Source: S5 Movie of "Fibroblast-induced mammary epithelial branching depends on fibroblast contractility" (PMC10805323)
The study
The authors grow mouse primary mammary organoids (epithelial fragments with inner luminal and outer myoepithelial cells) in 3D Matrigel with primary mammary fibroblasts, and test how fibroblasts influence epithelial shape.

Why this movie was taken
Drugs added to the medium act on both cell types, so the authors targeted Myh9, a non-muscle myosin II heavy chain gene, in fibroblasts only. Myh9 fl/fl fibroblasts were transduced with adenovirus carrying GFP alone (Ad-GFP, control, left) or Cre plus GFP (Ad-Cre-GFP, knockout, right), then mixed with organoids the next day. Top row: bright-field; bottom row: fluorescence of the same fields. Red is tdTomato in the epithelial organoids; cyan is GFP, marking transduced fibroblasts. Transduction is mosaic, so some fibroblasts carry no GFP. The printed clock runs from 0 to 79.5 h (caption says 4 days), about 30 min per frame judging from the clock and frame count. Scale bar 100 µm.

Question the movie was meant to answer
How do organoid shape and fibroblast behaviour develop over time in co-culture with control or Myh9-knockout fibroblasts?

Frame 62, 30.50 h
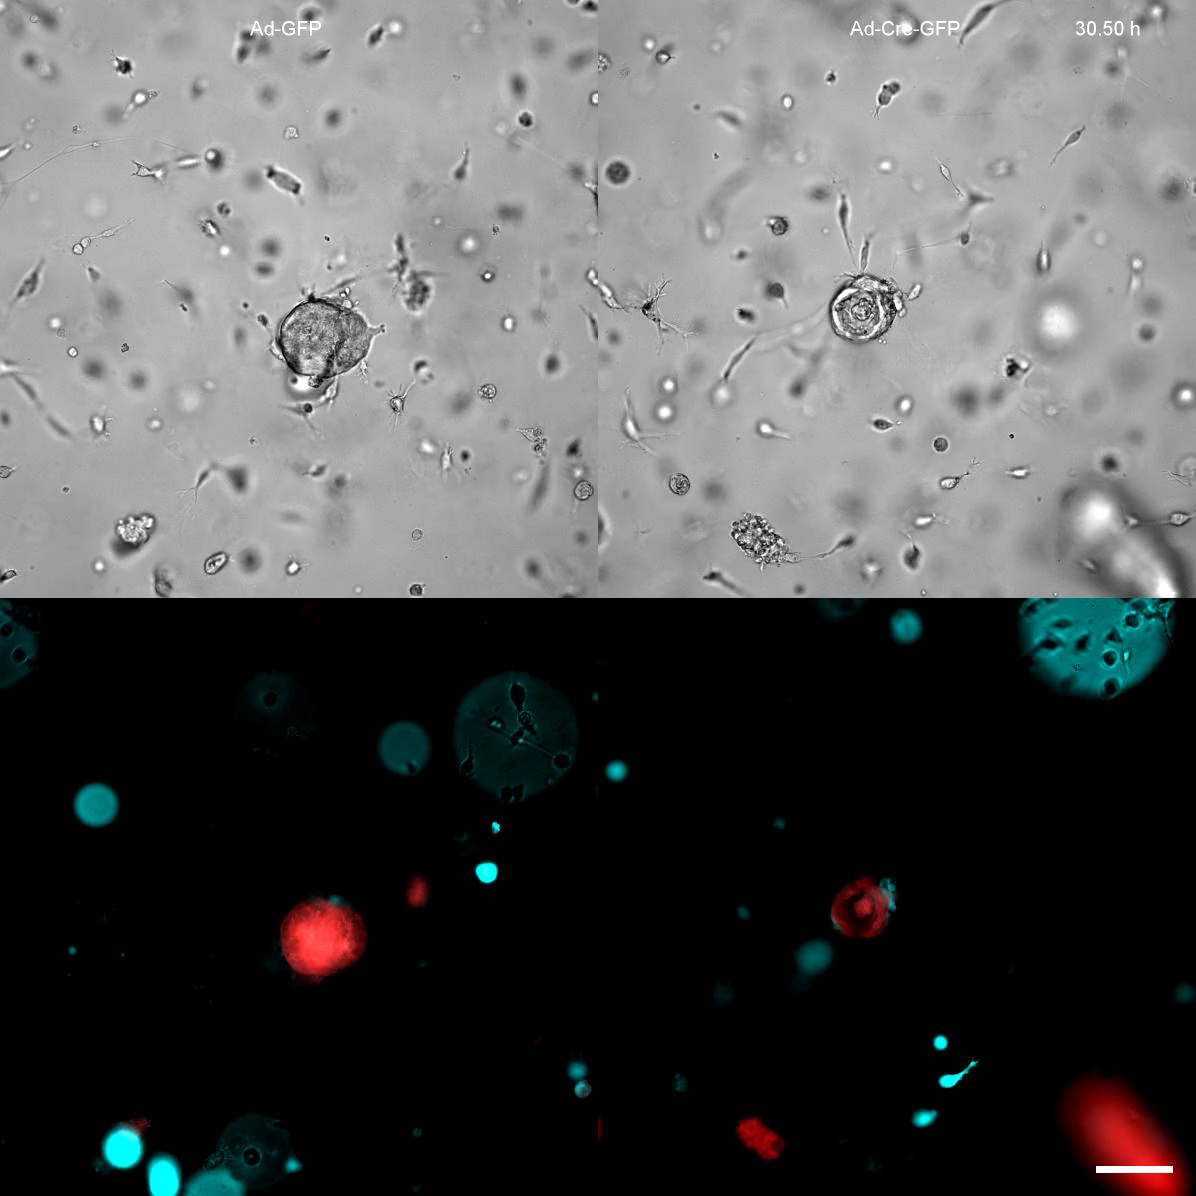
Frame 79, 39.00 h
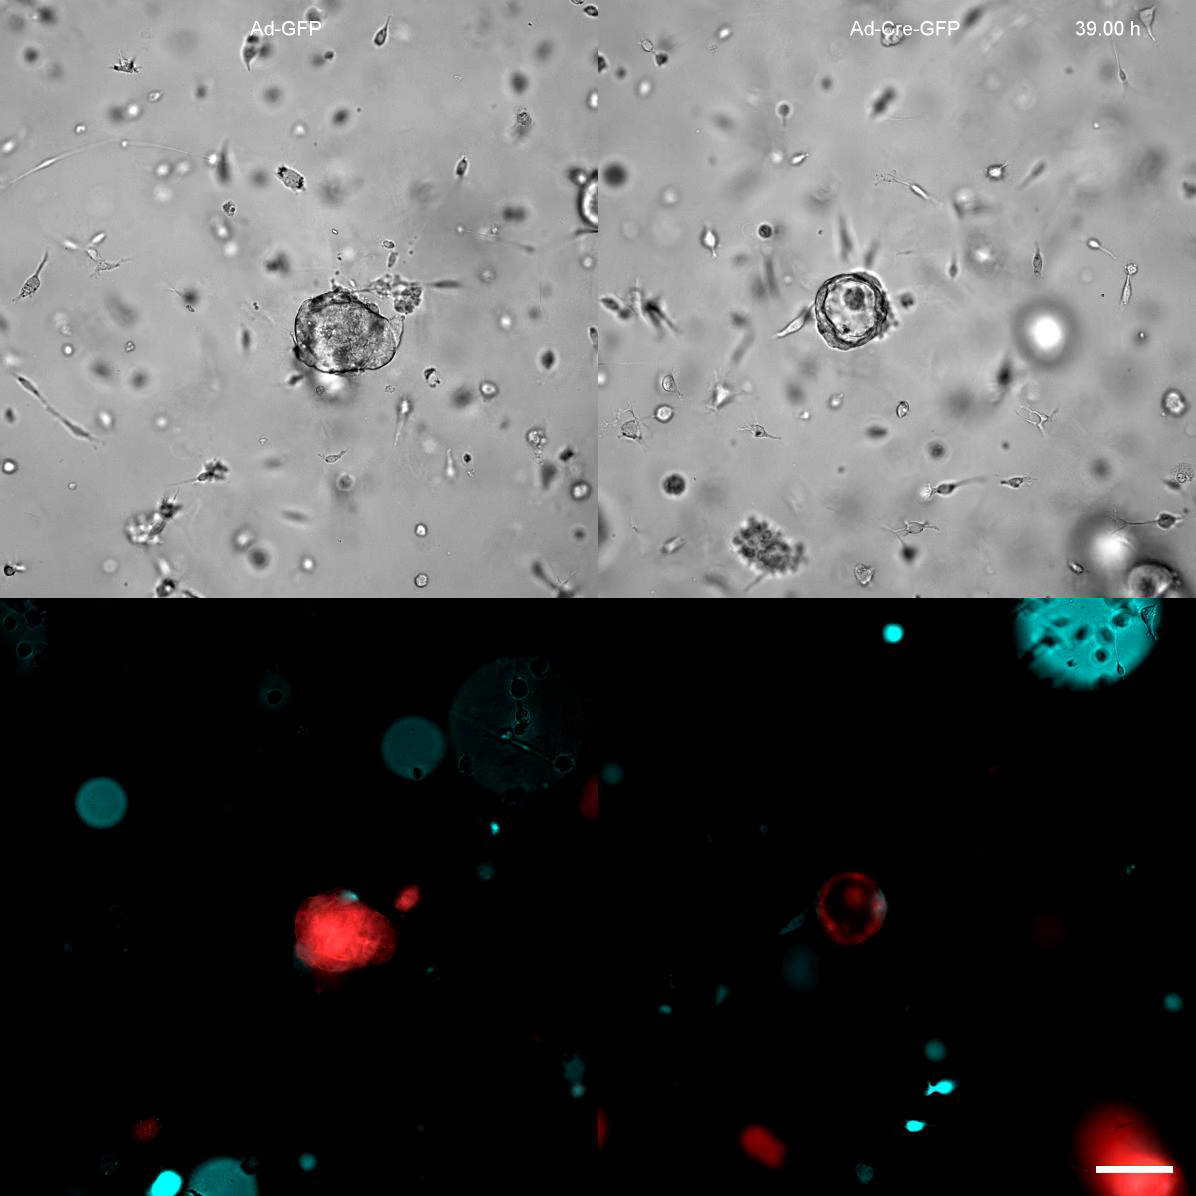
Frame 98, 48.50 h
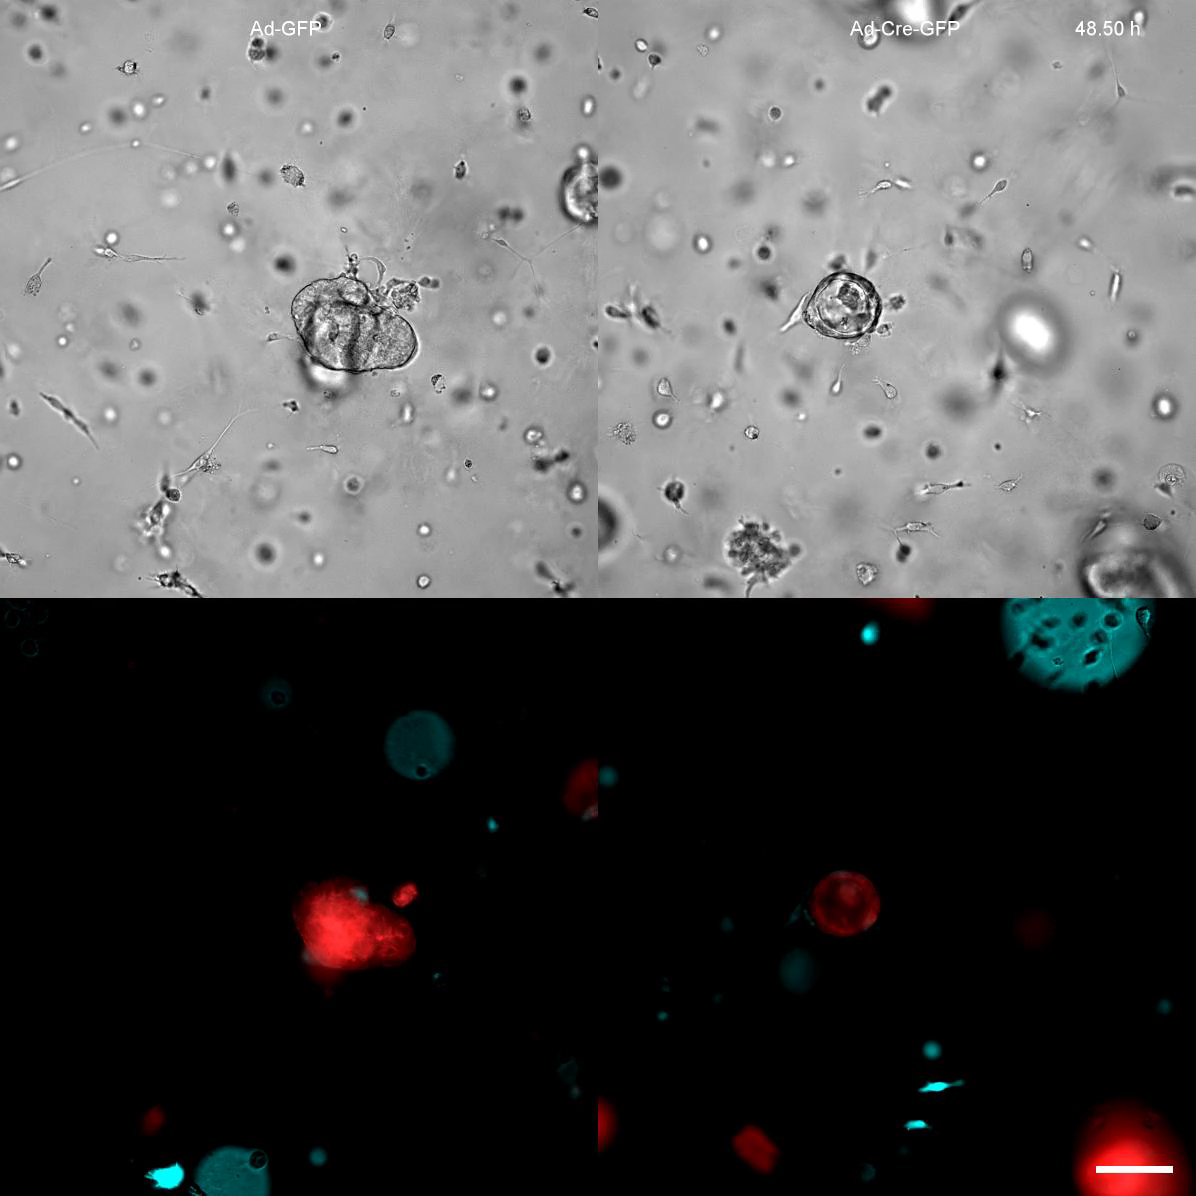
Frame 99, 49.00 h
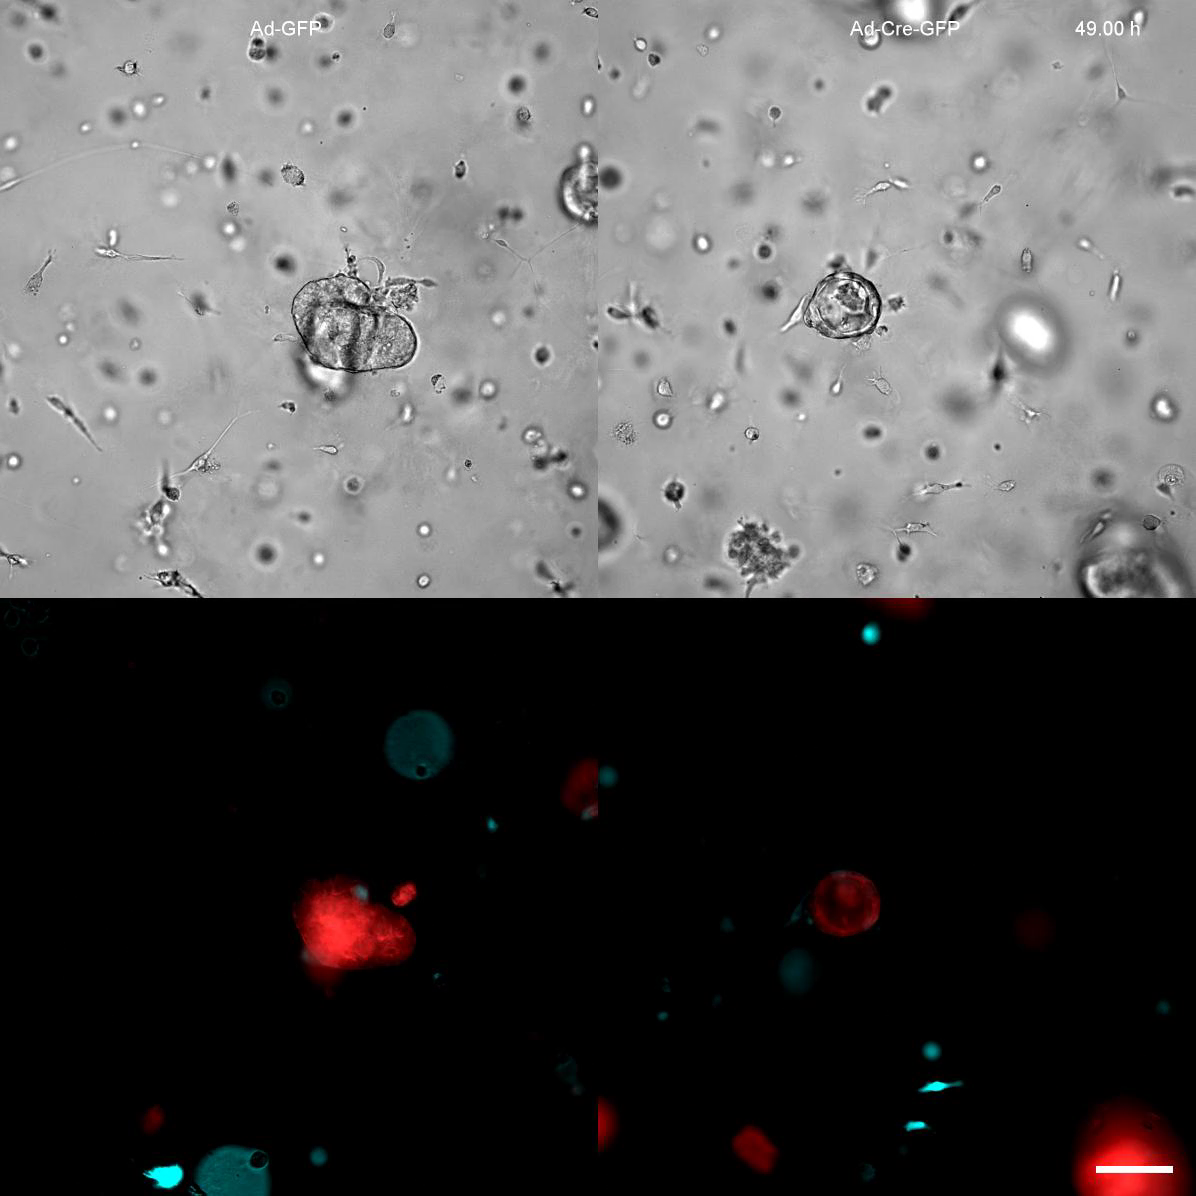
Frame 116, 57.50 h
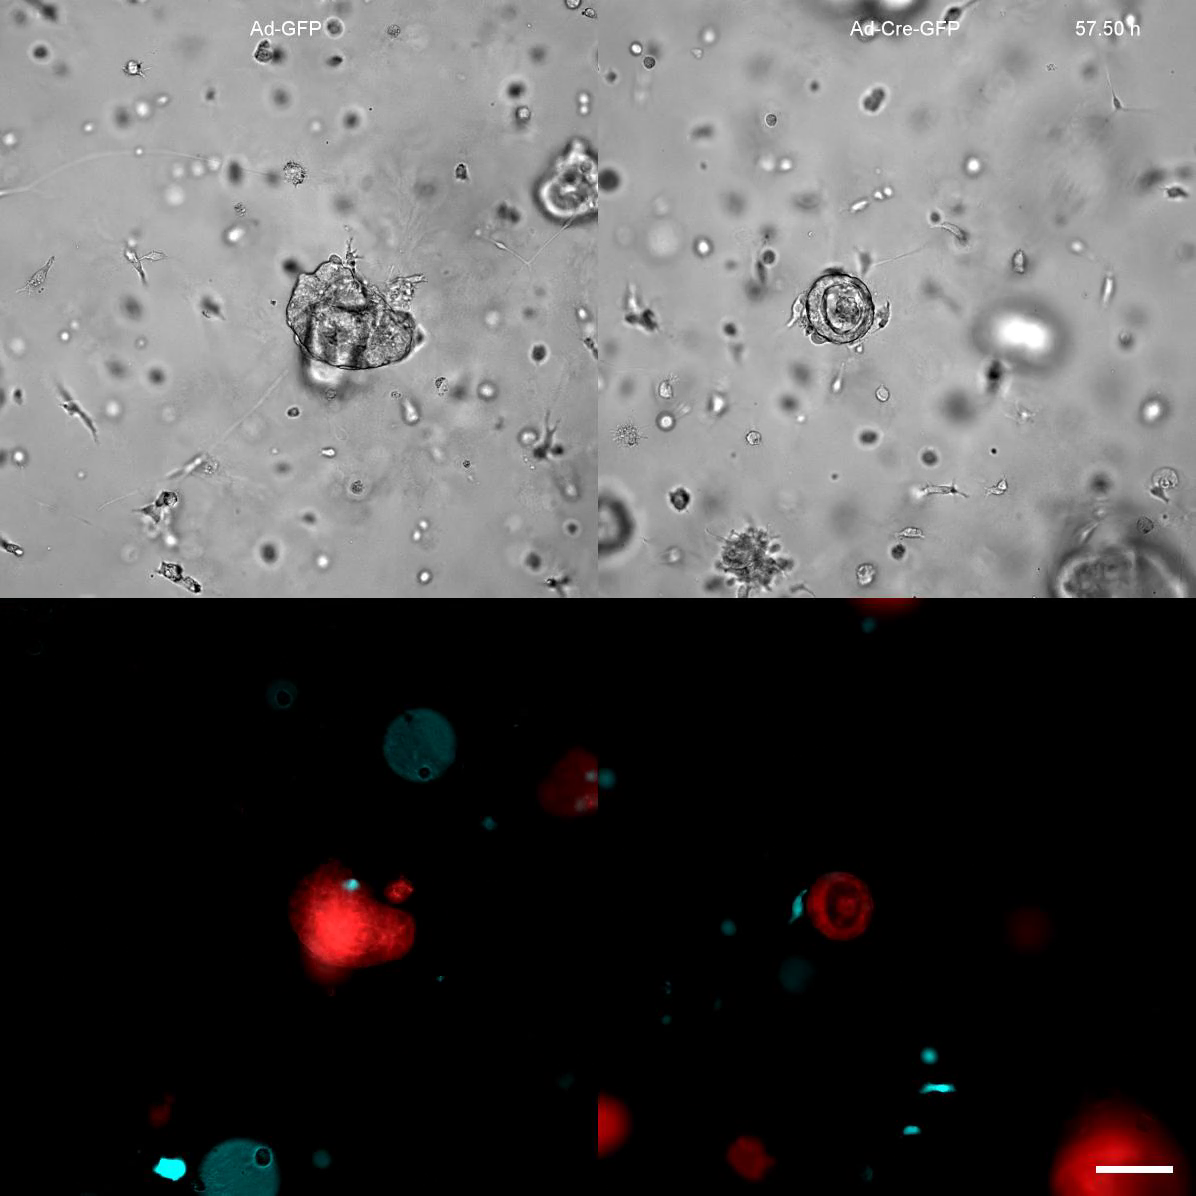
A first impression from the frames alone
A second GFP-positive patch ends up at a second groove of the same organoid. Seen: besides the fibroblast in the main notch, a weaker GFP patch stays on the opposite flank from about 39 h. In late frames it lies at the junction between the organoid body and a dim tdTomato lobe. The notes recorded it only as a persistent flank patch. Inference: if a labelled fibroblast sits at each of two grooves in a mosaic culture, fibroblast position may predict cleft position. Alternatives: grooves passively trap cells, or the two signals overlap only in projection.

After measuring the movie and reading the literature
Second labelled spot near a fold, already known
A second faint green signal stays on one side of a breast organoid and ends, in projection, where a new lobe meets the body, but one spot in one focal plane cannot show that it made the fold, and the paper already reports that fibroblasts gather at branch necks.

What cannot be tested comes first. The movie has one focal plane, labels only some fibroblasts, and offers two labelled sites on one organoid, so it cannot show whether fibroblast position predicts cleft position.

The observation itself holds. A second green signal sits on the lower-left flank of the control organoid in 88 of 91 frames from 70 to 160; the same test finds it in 0 of 14 frames at 40-53, and finds no such blob elsewhere outside the top notch sector in 121 frames. It is not tdTomato bleed-through, since the dim lobe is almost free of green late on. At the end it lies, in projection, at the corner of the body and the defocused lobe.

Evidence against a simple story must be stated. A second measure finds the patch no stronger than the control sector at frames 102-116, and the movie refocuses at 117. The signal shrinks from about 28 um to 11-13 um and matches a small round body in bright field. Its angle drifts gradually, which favours one cell, but identity is inferred. The compact spot and the blurred lobe differ in focus, so it may lie over rather than in the groove. The late form, unlike the strap-shaped notch cell, could be a rounded or dying cell.

Order is unresolved. By eye a red tongue appears at frames 54-62, before the green cell settles, with a bright bulge at 62. Measured, the cell reaches the red edge at about frame 58, and the lower dim band exceeds control sectors only from 78. My earlier statement that the lobe came first is withdrawn, as is my statement that the patch did not persist.

In the one other movie that could test it, S2, GFP fibroblasts sit at bud necks. The one knockout organoid here has labelled contact and stays round.

The biology is in the source paper. Fig 3C plots contact at nearly all necks and few tips in 21 organoids. The text says contact precedes branching. Fig 4E appears to print this organoid with the pale spot uncommented. A reviewer raised the late-arrival alternative and the authors answered it. Outside the source, mammary clefts are also studied in FGF2 organoids with stroma removed. What remains is a per-site test against chance, needing z-stacks and a label on every fibroblast.

Verdict: a real, nearly continuous signal, a causal reading that is untested, and a general result already published.

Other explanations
Rivals 1-4 are about cause, depth or cell state and overlap with the best explanation, so they do not sum to 100.
1. This labelled cell helped make this cleft (about 20%). For: measured contact at about frame 58 precedes the measured lobe at about 78; authors' claim about contact points. Against: red tongue and bright bulge by eye at frames 54-62; unlabelled cells there too; late cell small and round; n=1.
2. Passive trapping or later occupation (about 35%). For: a check order by eye; rounded late form. Against: measured order.
3. Projection only, above or below the junction (about 35%). For: spot and lobe differ in focus; late spot inside the outline. Against: round body at the rim in bright field, frames 126-138.
4. Late spot is a dying rounded cell or debris (about 25%). For: 11-13 um, round, granular neighbours. Against: bright to frame 160.
5. Two different cells, early and late (about 25%). For: size change, weak frames 102-116, refocus at 117. Against: 21 of 24 frames between 102 and 125 still show the blob and the angle changes gradually.
6. Bleed-through or display artefact (<5%). Against: checks.

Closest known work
PMC10805323 (source; opened): nearest. Same: labelled fibroblasts at branch necks, early contact, and the claim that contact points become clefts. What is left: tracing this one pale spot, and a per-site test against chance, which this movie cannot do.
PMC10112963 (opened by passages): mammary bifurcation in FGF2 organoids with stroma removed; epithelial cells slow at the cleft. Clefts there need no added fibroblasts.
PMC10300433 (abstract only): embryonic mammary tip bifurcation by local cell-cycle and motility control.
PMC5954160 (abstract only): salivary clefts by epithelial buckling.

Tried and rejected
Withdrawn from my first report: (a) that the patch is not persistent. I relied on one local-background measure and overlooked that a check still found blobs at frames 104 and 110; the every-frame count gives 88 of 91. (b) that the lobe came before contact. That was by eye, and the measurement came out the other way, so order is now left open. The gap measure is projected, bottoms out at 1 px, and the band measure includes blur, so it does not settle order either.
Rejected: red bleed-through. Suggestive only: lobe green/red about twice the control rim at frames 104-132. Not run: GFP sites versus random sites, no power with two sites. A mesenchymal folding search gave nothing closer.

